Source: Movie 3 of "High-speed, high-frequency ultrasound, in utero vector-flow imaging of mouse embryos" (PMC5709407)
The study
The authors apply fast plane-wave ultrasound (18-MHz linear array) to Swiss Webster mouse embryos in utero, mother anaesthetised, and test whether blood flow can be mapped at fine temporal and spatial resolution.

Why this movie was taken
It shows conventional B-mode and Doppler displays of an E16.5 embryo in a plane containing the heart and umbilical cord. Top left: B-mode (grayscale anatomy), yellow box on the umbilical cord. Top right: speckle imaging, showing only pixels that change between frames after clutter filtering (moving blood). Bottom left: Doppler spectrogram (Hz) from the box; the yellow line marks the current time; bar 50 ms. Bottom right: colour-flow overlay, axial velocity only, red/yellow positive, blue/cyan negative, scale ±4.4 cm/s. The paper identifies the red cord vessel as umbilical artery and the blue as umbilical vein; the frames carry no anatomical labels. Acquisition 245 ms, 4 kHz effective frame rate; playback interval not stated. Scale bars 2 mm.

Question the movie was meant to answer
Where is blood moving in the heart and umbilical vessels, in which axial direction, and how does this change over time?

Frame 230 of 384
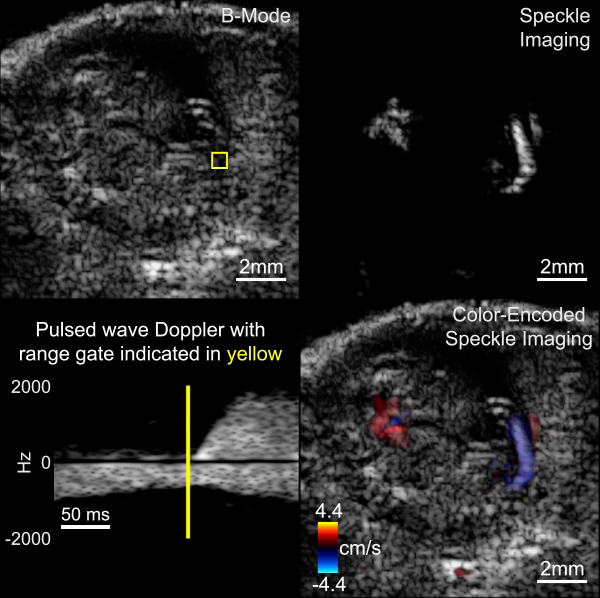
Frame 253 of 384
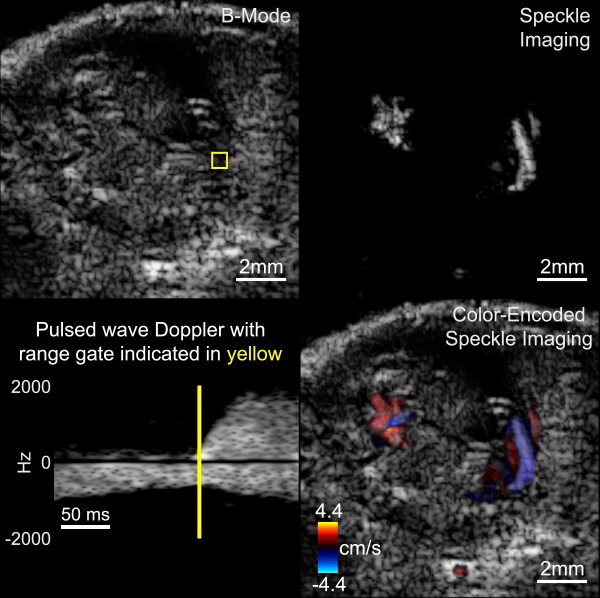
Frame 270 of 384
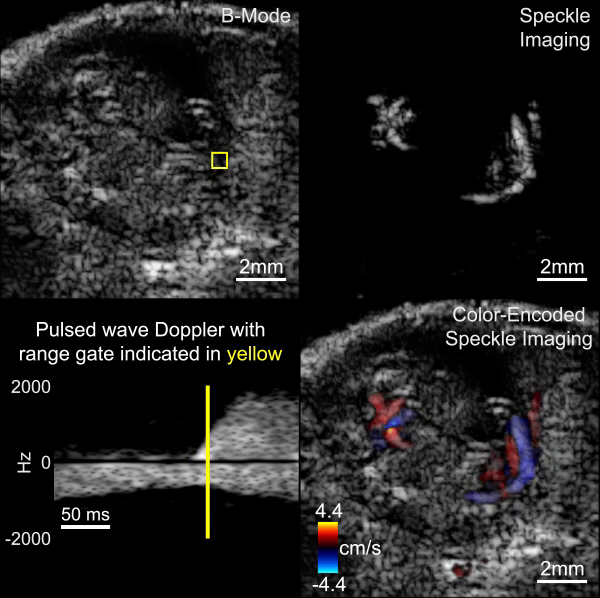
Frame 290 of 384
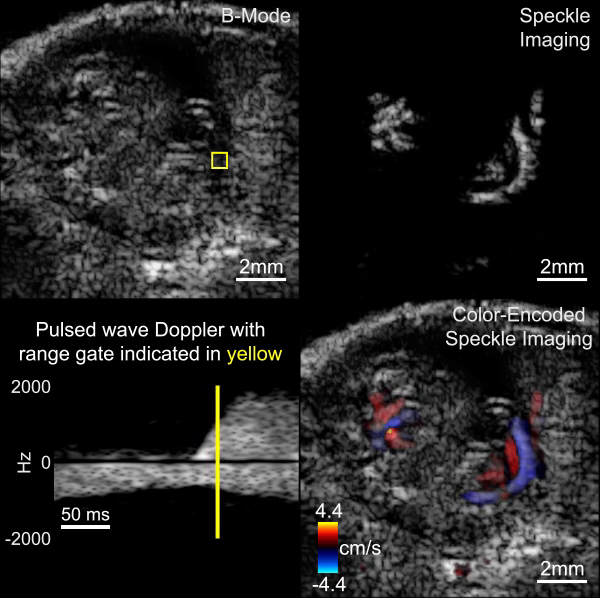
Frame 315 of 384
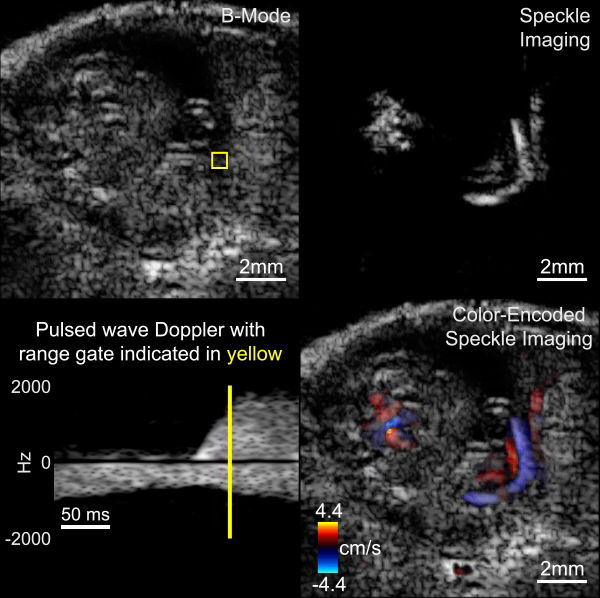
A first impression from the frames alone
Two opposed streams cross at a fixed place in the heart throughout ejection. From about frame 230 a narrow negative stream lengthens diagonally through the positive band and holds its place to the end, giving a star-like crossing with a fast positive core at its edge. It persists for about 75 ms, too long for a passing leaflet. At this stage the aorta and pulmonary trunk are separate and spiral past each other, so the crossing could be the two outflow paths seen in one plane. Atrial filling during ventricular systole is an alternative: the negative stream strengthens over roughly the period when umbilical venous return recovers. Recirculation beside a jet, or aliasing, remains possible.

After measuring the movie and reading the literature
Apparent crossing streams in a beating mouse-embryo heart
In one beat of one embryonic mouse heart, a lasting band of blood moving away from the probe lies between two bands moving towards it; whether two streams really cross, or a sideways flow only looks split because Doppler sees one direction, cannot be settled from these movies.

The deciding tests cannot be run here: there is one plane, one pulse rate, and the file ends before the artery slows. The cause of the pattern is therefore open.

What is seen is solid for this single heart. Flow has two bursts separated by a quiet moment near frames 190-200. The second starts about 20 ms before the umbilical artery accelerates, which suggests ventricular ejection; the paper's caption calls its later part diastole, which sits poorly with an artery at its plateau. In this burst a negative stream appears near frame 211, lengthens to about 1.9 by 0.5 mm, and fills most of a fixed test area in all 155 frames from 230 to the end, 78 ms. No valve leaflet would do that. The fast core stays put, but the stream's centre drifts as it extends, and the positive band shrinks by half.

The stream as a whole is not aliasing: most of its pixels turned from positive to negative through low speeds, and its upper edge crosses zero smoothly. The core is another matter. Across its edge the jump exceeds the unambiguous range in 139 of 140 frames, so local aliasing or mixed averaging remains possible. The colour bar adds doubt: a matching frame is labelled +/-8.6 cm/s in Fig. 5 and +/-4.4 in the movie, and the vein colour favours 8.6.

Are the streams opposed? Colour Doppler sees only motion along the beam. The vector movie of the same recording shows blue-stream arrows pointing left in 35 of 36 cases, and lower red arrows in 11 of 13, while upper red arrows point right in 24 of 25. Looser settings keep the blue result (39 of 43, 62 of 71, 11 of 15) but blur the others. So blue and lower red may share one leftward flow, with only the upper red running against it.

Several measurements cut against that. Arrows at the right edge, the supposed source, point left in only 2 of 5. The left half of the blue stream has almost no readable arrows. Lower red tilts upward in only 8 of 13. The lateral direction failed to get a clean check in the cord. I therefore give this reading about 35%, with atrial filling, crossing outflows and a vortex all alive. The stream begins while venous flow is still falling, which weakens but does not remove atrial filling.

The paper does not describe the crossing, but Fig. 6c already draws these directions. Separate fast outflows at this age are known from point Doppler. The value is modest: a caution about colour signs, plus scale and phase labels worth correcting.

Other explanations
Two outflow paths crossing (about 15%). For: appears with presumed ejection and lasts to the end of the file. Against: no great artery is traced; blue and most lower red arrows share a leftward direction. Deceleration gating cannot be run.
Atrial or venous filling during ventricular systole (about 20%). For: physiological; late growth overlaps venous recovery (477 Hz at frame 274 to 630 Hz at 384). Against: the stream starts near frame 211 and heart negative area is 252 px at frame 274, when venous flow is at its minimum.
Vortex or recirculation beside a jet (about 15%). For: upper red is antiparallel to blue, and arrows curve at the core. Against: no closed loop shown. Not excluded.
Whole-stream aliasing (about 5%). Against: reversal through low values and a smooth upper edge.
Aliasing or mixed-sign averaging at the core only: not excluded and compatible with any reading above. The largest jump near the core exceeds one Nyquist unit in 139 of 140 frames. Near-contacts of fast opposite colours (threshold 0.6, 4 px) occur in 27% of late heart frames, 2% of the earlier burst, and 39% of control cord frames. Great-artery peaks of 36-44 cm/s at E17.5 far exceed the 8.6 cm/s limit.
Moving leaflet (under 3%): the stream lasts 78 ms.
Other or unresolved: about 7%.

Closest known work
Nearest: PMC5709407 (opened, source). Fig. 6c and Movie 4 show the same heart and moment with flow directions drawn. Left as new: only the description of a lasting axial sign pattern (78 ms), its onset near frame 211, and the scale and phase-label conflicts.
PMC3951091 (opened, passages): mouse fetal Doppler E12.5-17.5, aorta and pulmonary trunk separate and closely related from E14.5, peaks 0.36 and 0.44 m/s at E17.5, A-dominant filling, 219 bpm. Point Doppler measurements.
PMC8592017 (opened, passages): term fetal mouse colour Doppler of arch and duct; different site.
PMC9363377 (opened, passages): human fetal ventricle simulation, diastolic vortices persisting into systole; different species and method.
PMC12674180 (opened, passages): plane-wave simulation in mouse aorta; method only.
PMC7355422 (not opened; abstract seen): pigeon heart colour Doppler, vortices and aliasing.

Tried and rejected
First arrow reading (14 blue, 9 lower red, 17 upper red arrows) was repeated with four settings and time bins; it held for blue, weakened for lower red and the right edge, and the claimed 15-degree convergence is withdrawn.
Lateral-sign control in the cord: not a clean pass.
Whole-stream aliasing: rejected; kept open at the core.
Strict contact test (0.7, 2 px): zero in the heart, but fires in only 19% of control frames, so not relied on.
Luma dip between yellow and blue: could come from resampling, not used.
Venous gating: poor early, partial late, not decisive.
Spectrogram before about 60 ms is contaminated by the scale bar, not used.
Hue cannot resolve below about a quarter of the scale; jump sizes are approximate.

